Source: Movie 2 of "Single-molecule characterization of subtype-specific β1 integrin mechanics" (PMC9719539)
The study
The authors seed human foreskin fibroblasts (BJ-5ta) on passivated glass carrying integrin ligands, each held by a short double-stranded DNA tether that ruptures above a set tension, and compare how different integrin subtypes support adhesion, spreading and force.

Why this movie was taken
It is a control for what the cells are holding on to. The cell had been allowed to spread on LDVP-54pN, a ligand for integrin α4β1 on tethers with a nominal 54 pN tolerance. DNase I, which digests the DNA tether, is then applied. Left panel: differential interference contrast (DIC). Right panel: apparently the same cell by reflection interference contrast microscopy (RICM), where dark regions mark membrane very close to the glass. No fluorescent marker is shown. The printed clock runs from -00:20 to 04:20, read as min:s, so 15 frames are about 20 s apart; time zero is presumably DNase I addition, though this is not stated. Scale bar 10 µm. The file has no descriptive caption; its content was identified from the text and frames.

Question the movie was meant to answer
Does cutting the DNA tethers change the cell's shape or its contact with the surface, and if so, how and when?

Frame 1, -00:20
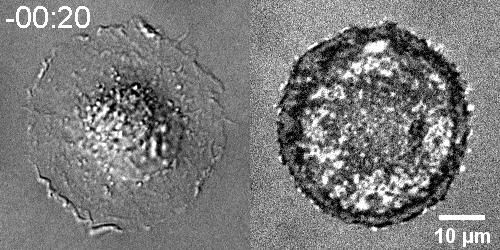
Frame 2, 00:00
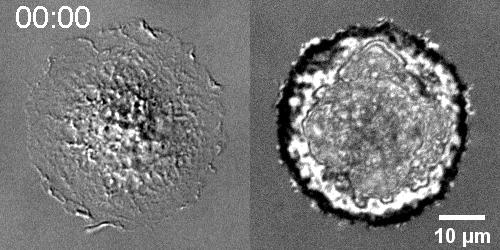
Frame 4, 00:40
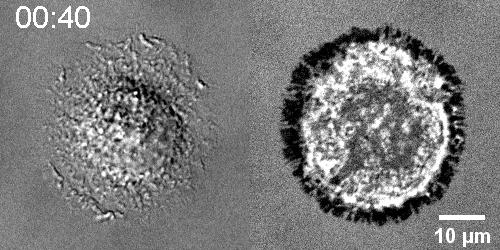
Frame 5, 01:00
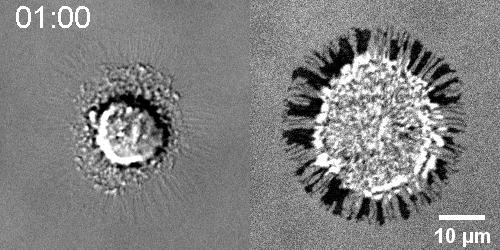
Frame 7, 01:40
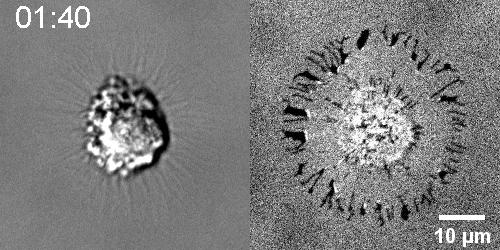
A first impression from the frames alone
A lobed ventral dome, like a fluid blister sealed by the rim, appears by 00:00 and partly settles by 00:40. Seen: at 00:00 a scalloped line of paired thin light-dark fringes encloses a grey area roughly 25-28 µm wide, at about bare-glass intensity, while the dark rim stays continuous. At 00:20 parts of the lobed outline remain, and by 00:40 the centre is again partly darker than glass. Known: closely spaced RICM fringes mean a steep slope, and loss of fringe contrast suggests a height beyond the useful interference depth. Osmotic changes can collect water between an adherent cell and its substrate. Inference: the membrane rose as a pocket with a closed edge, then partly came down. A pocket formed within 20 s behind an intact seal needs fluid from somewhere, either through the rim or out of the cell. The lobes suggest pinning by surviving adhesions. This could be an osmotic or flow response to the addition rather than tether digestion, so the first event may differ in cause from the later collapse.

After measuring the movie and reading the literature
Cell's middle appears to lift before detaching
In the one cell filmed, at about the time an enzyme that cuts its DNA anchors was presumably added, the middle of the cell's underside appeared to lift off the glass inside a still-attached outer ring, then partly returned before the cell retracted.

What cannot be tested comes first. There is one DNase movie with one cell (1 of 1), no buffer-only or inactive-enzyme control, and no absolute height. The cause is therefore open.

The movie was made to show that fibroblasts on LDVP-54pN hold on through DNA tethers. The authors report end points: cells detach, or shrink, by 5 min after DNase I. The frames show an earlier step in this cell.

At -00:20 the underside is a mosaic of close contact and bright pockets, as in the LDVP cells of Movies 1 and 4. In the next frame the interior has changed completely: correlation 0.06, against a minimum of 0.96 for 20-s pairs in Movie 1. Within a lobed contour of 747 µm2, half the footprint, the dark fraction falls from 44% to 3%. Bright and dark lines follow the contour, as expected of a membrane climbing several hundred nanometres, if the rise is monotonic. The dark rim stays continuous, but narrows, and its pattern changes too. The first reader was right about the event; the dome is larger than stated and brighter than bare glass.

By 00:20 separate lobes remain, and by 00:40 the dark fraction is 28%, falling again to 6% at 01:00. The return is partial and brief, before the cell retracts and leaves fibres.

Display scaling changes per frame, but the event survives scaling to noise, and DIC changes in the same interval. A focus change, or reflections from the upper surface, could contribute: an untreated RGD cell shows similar, slower contours.

The best-supported reading is fluid trapped beneath the cell. Kosmalska and colleagues showed water confined under cells raising ventral domes that are resorbed in minutes and become wider with weaker integrin adhesion. Their domes are far smaller. Whether fluid moved because the added solution changed osmolarity or flow, or because digestion released the interior under tension, is not separated (about 45% and 40%). Partial return and poor macromolecule access beneath cells argue against digestion. The absence of an obvious dome 1 min after another injection (Supplementary Fig. 3c) argues against a general injection effect.

The lift is not described in the parts of the paper I read. I class it as a possible, unusually large case of a known kind, in one cell. At most it warns that the first minute of this control may mix handling with tether cutting.

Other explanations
1. Tether digestion plus contraction (about 40% given a lift). For: DNase presumably added at zero, tether Cy3 gone by 5 min, collapse follows from 00:40-01:00, no dome seen after a different injection. Against: partial return; and added TGT bound everywhere except under spread cells (text; Supplementary Fig. 3c), which suggests limited macromolecule access beneath the cell, so the rim would be expected to lose bonds first. That is indirect.

2. Focus or display artefact (about 10%). For: per-frame stretching, rim RICM and DIC correlations also drop to 0.41 and 0.52, DIC granules look different in frame 2, and defocus of frame 1 is not excluded. Against: lines survive noise scaling, lobes persist into frame 3, contact is lost mainly in the interior; frame 1 contrast (1.84 noise SD) resembles Movie 4 (2.05), though below Movie 1 (about 3.9).

3. Reflection from the upper surface, or altered cell thickness or density (about 10%, may coexist). For: similar contours in Movie 5 without DNase; bright and dark contrast rise together against noise. Against: speed and closed lobes.

4. Hypo-osmotic swelling: not excluded; the direction was not measured.

5. Lobes pinned by surviving adhesions: untested; no tether image.

Also possible: the true gap between frames 1 and 2 may exceed the printed 20 s if acquisition paused for the addition.

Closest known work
Nearest: PMC4490354 (Kosmalska 2015, opened). Same: fluid confined under adherent cells lifts the ventral membrane quickly, resorbs in minutes, and weaker integrin adhesion gives wider domes. Differs: about 2 µm domes, a known hypo-to-iso step, fluorescence. What is left as new: one cell-wide dome about 31 µm across inside a continuous rim, on DNA tethers, in one cell, cause unknown.

PMC10656516 (opened): hydraulic blisters in adhered lipid vesicles under osmotic stress; no cells or DNase.

PMC9944300 (opened): model of basal outpouchings under imposed pressure.

PMC10787898 (opened): IRM of trypsin-EDTA de-adhesion in HeLa with larger basal fluctuations; the passages read describe no closed dome, but it was not read whole.

Ten searches (22-24, 26-30, 36, 37) returned no DNase-release RICM study with a dome. That is a limited search.

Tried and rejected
Lateral shift: rejected (0.068 at best). Pure contrast stretch: rejected. Ordinary 20-s change: rejected against Movie 1. 'Bare-glass intensity': rejected (+40 levels). Dropped from my first version: that the rim stays unchanged (it narrows and its pattern changes), and that a focus change would have to spare the rim. Contrast-to-noise as proof of denser cytoplasm: not relied on. Frame 3 footprint (6475 px) failed because the rim mask did not close. Dome outline versus later peel line: overlaid by eye only, no statistic. Tool calls are exhausted, so no further test could be run.

